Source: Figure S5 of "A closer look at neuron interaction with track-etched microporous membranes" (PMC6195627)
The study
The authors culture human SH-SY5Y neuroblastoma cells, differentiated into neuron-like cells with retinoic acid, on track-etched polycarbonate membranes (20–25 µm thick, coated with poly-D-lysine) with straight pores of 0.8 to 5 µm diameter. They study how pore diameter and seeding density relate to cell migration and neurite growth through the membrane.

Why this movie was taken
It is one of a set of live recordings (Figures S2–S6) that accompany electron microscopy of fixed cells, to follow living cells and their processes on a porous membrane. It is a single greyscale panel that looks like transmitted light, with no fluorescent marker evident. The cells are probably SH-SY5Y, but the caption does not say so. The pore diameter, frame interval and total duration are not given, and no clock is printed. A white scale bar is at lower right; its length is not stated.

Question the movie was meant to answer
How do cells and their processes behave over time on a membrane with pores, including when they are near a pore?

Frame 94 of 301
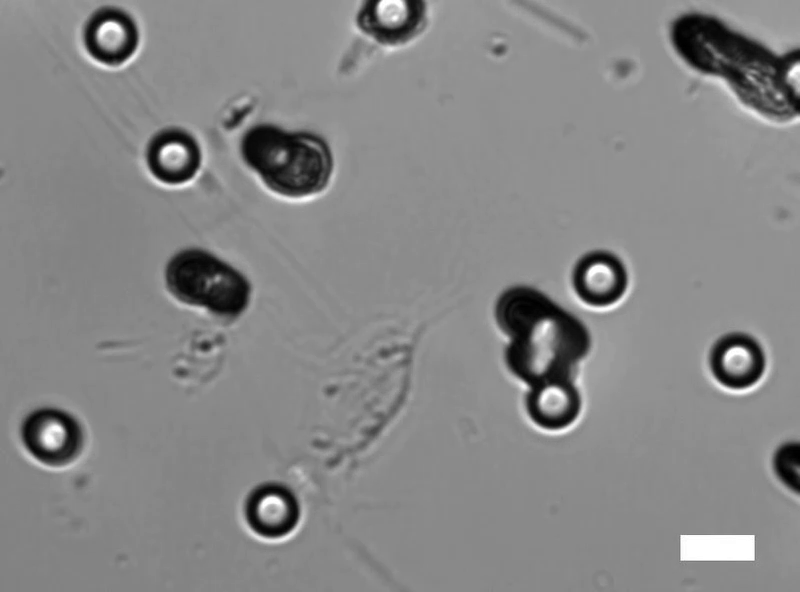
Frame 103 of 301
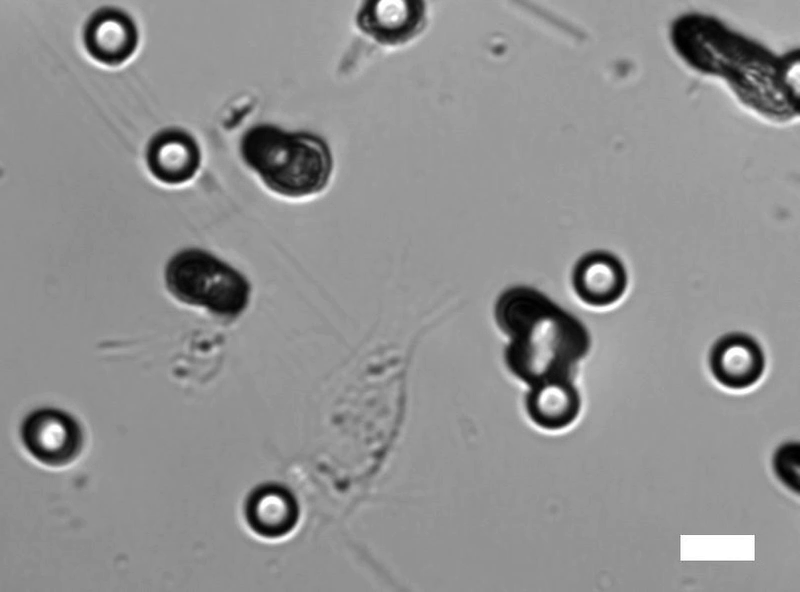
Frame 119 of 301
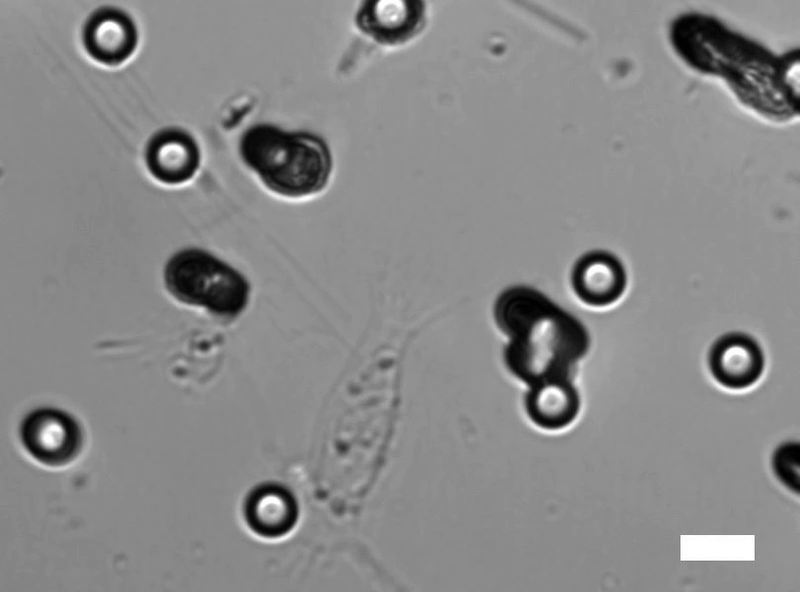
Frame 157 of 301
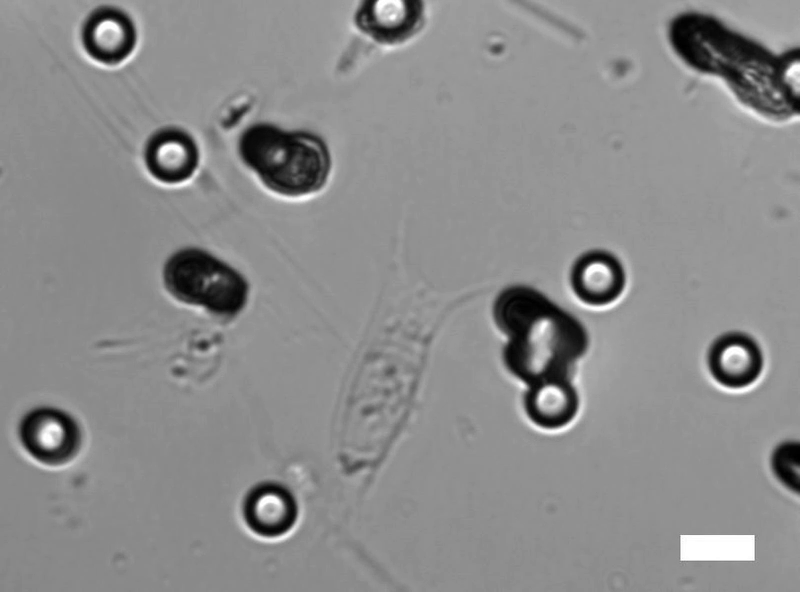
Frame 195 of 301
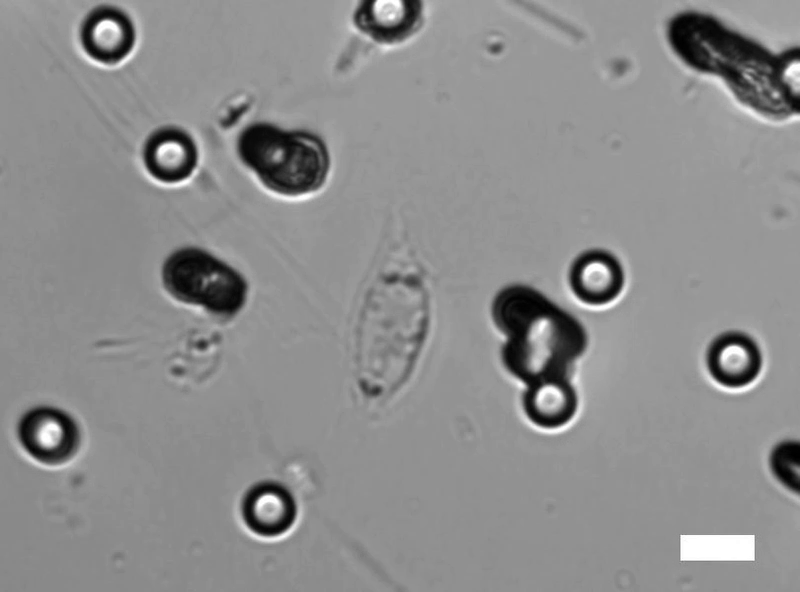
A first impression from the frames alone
The cell reverses polarity by building a front from its trailing end before the old front lets go. Seen: the process at the trailing corner extends to the fused pores' rim by about frames 125-132, while the old front beside the single pore holds until about frame 138. The old front then withdraws, fastest around 144-151, and the body follows the new front. Two opposed protrusions therefore coexist before reversal. Inference: a competing protrusion may win a tug-of-war and cause the reversal, instead of the cell first losing its front and then repolarising. A rear process that can become a leading process is relevant to neurite-like cells, and the background does not describe it. The order is visible; the cause is not.

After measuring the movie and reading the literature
Old tail regrows before the cell backs up
In one neuroblastoma cell stalled beside a pore, a leftover tail regrew behind it while the old front was still spread, and then the front let go and the cell backed away; the tail was there long before, the cell did not follow it, and nothing shows that it caused the reversal.

Does this neuroblastoma cell, turning back beside a pore, lose its front and then repolarise, or protrude at its other end while the front still holds?

Limits first. Cause cannot be tested in unlabelled brightfield, there is no plain-membrane control, and only two reversals in four movies could be scored. What the movies can test goes against the causal reading.

The order itself is largely as reported, in one cell. After correcting drift and flicker, I followed both ends with ridge filters and by eye. The old front keeps its full spread at frames 113-128. The opposite process grows about 35 px outward from 121 to 130 and reaches the visible limit at the fused pores. The front's fingers then shorten by about a quarter (129-137) and the main edge collapses at 139-152. The body turns at about 128. The stated refuting result was not found.

Two parts need correcting. The process is not a newly built front. Thin processes touched the fused pores as the cell passed at frames 20-28, and an arm was at the rim in 20 of 21 frames in 63-83, shortened, and grew again. Nor does the body follow it: travel is 36 degrees off the arm's axis, toward an upward fan of spikes that had begun by 104, and the arm is later released.

During its first rim contact the body moved about 46 px away from it, so contact does not suffice for reversal. In S3 a rear process also grows while the front is engaged at pores, but the body continues forward, the process beads and retracts at frames 34-42, and the body turns at about 38-42 by other protrusions. So the order is 2 of 2 scored reversals, with a rear process leading in 0 of 2. S4 and S6 could not be scored.

Advance was already intermittent from about 104, so a stalled front may have released the rear; this cannot be separated from a tug-of-war.

The S5 caption reports the reversal and says the right-hand neurite retracts. The text credits pore-edge sensitivity. Neither gives the order. Figs 5 and 6 show fixed cells. Opposed protrusions and reversal by protrusion competition are well known on lanes, tails become leading processes in glia, and arm competition and turn order have been measured.

Verdict: a real sequence in one cell, a new setting for a known kind of event, cause untested. Next: many reversals at pores and on plain membrane, scoring which end changes first, with the rear process severed before the front releases.

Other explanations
1. Stall first: the front's arrest frees the rear, and the arm and spikes are consequences. For: advance near zero at 104-112 and falling again by 124, before or during arm growth; rear spikes from 104. Against: front area was still maximal at 128. About 50%; it overlaps the best reading and cannot be separated from a tug-of-war here.
2. The arm wins a tug-of-war and pulls the front off (first reader). For: order; finger loss (129) coincides with the tip reaching the rim (130); the centroid turns at about 128. Against: tests a-c. About 10%.
3. The upward fan, with or without the arm, is the effective new front. For: it is on the travel side and grows 240 to 490 px at 136-156. Against: most of its growth is after the centroid turn. About 25%; compatible with the best reading.
4. Passive tail pulled out by body movement: rejected for 121-131 (about 10%), since the tip moves about 35 px outward with the body almost still; it fits the arm's earlier persistence.
5. Collapse first, then repolarisation: rejected for the main collapse. The early finger loss at 129-137 starts after the arm began to regrow.
6. Imaging artefact: excluded for drift, flicker, duplicates. The tip beyond x about 500 is hidden by the pore halo, so contact is inferred.

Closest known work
Nearest: PMC11062138 (opened in passages), review of mesenchymal cells on 1D lanes: protrusions at both ends most of the time, spontaneous reversals, and a model of protrusion competition through membrane tension and clutch. Same: opposed protrusions in an elongated adherent cell that reverses. Differs: lanes, other cells, no pores. Left as new: only the setting (SH-SY5Y beside an 8 µm pore) and the re-use of a residual process, one cell.
PMC3522601 (opened): Schwann cells; after drug-induced front collapse a few reverse with "the original trailing tail becoming a new leading process". Same: tail becomes leader. Differs: collapse first.
PMC5498622 (opened): same in olfactory ensheathing cells with frontal ML-7.
PMC12757058 (opened): competing arms choose direction by seesaw oscillations on networks.
PMC10150694 (opened): neutrophil fronts split at an obstacle compete until one retracts; both are forward branches.
PMC5863766 (opened): Dictyostelium turns protrusion-first to attractant, retraction-first from repellent.
PMC8595366 (abstract only): neutrophil reversal in channels.

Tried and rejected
First arm detector missed an arm visible by eye because its null included other protrusions; replaced (null frames 245-301), which recovers the arm in 63-83, 92-120 and 121-168 but catches side spikes after about 170. First body tracker was unstable; replaced by a weighted centroid, whose frame-to-frame speed is still noisy: +2.1 px/frame at 116, -1.9 at 132, +0.8 at 136. So the stall time is known only to about 10-15 frames. Column-maximum kymograph too contaminated for arm timing. S3 mask does not track the thin rear process; that was read by eye. My first draft put the stall at about 120; a check shows it was intermittent from 104. Searches 26, 28 and 33 found no direct neuroblast, stick-slip or SH-SY5Y case.

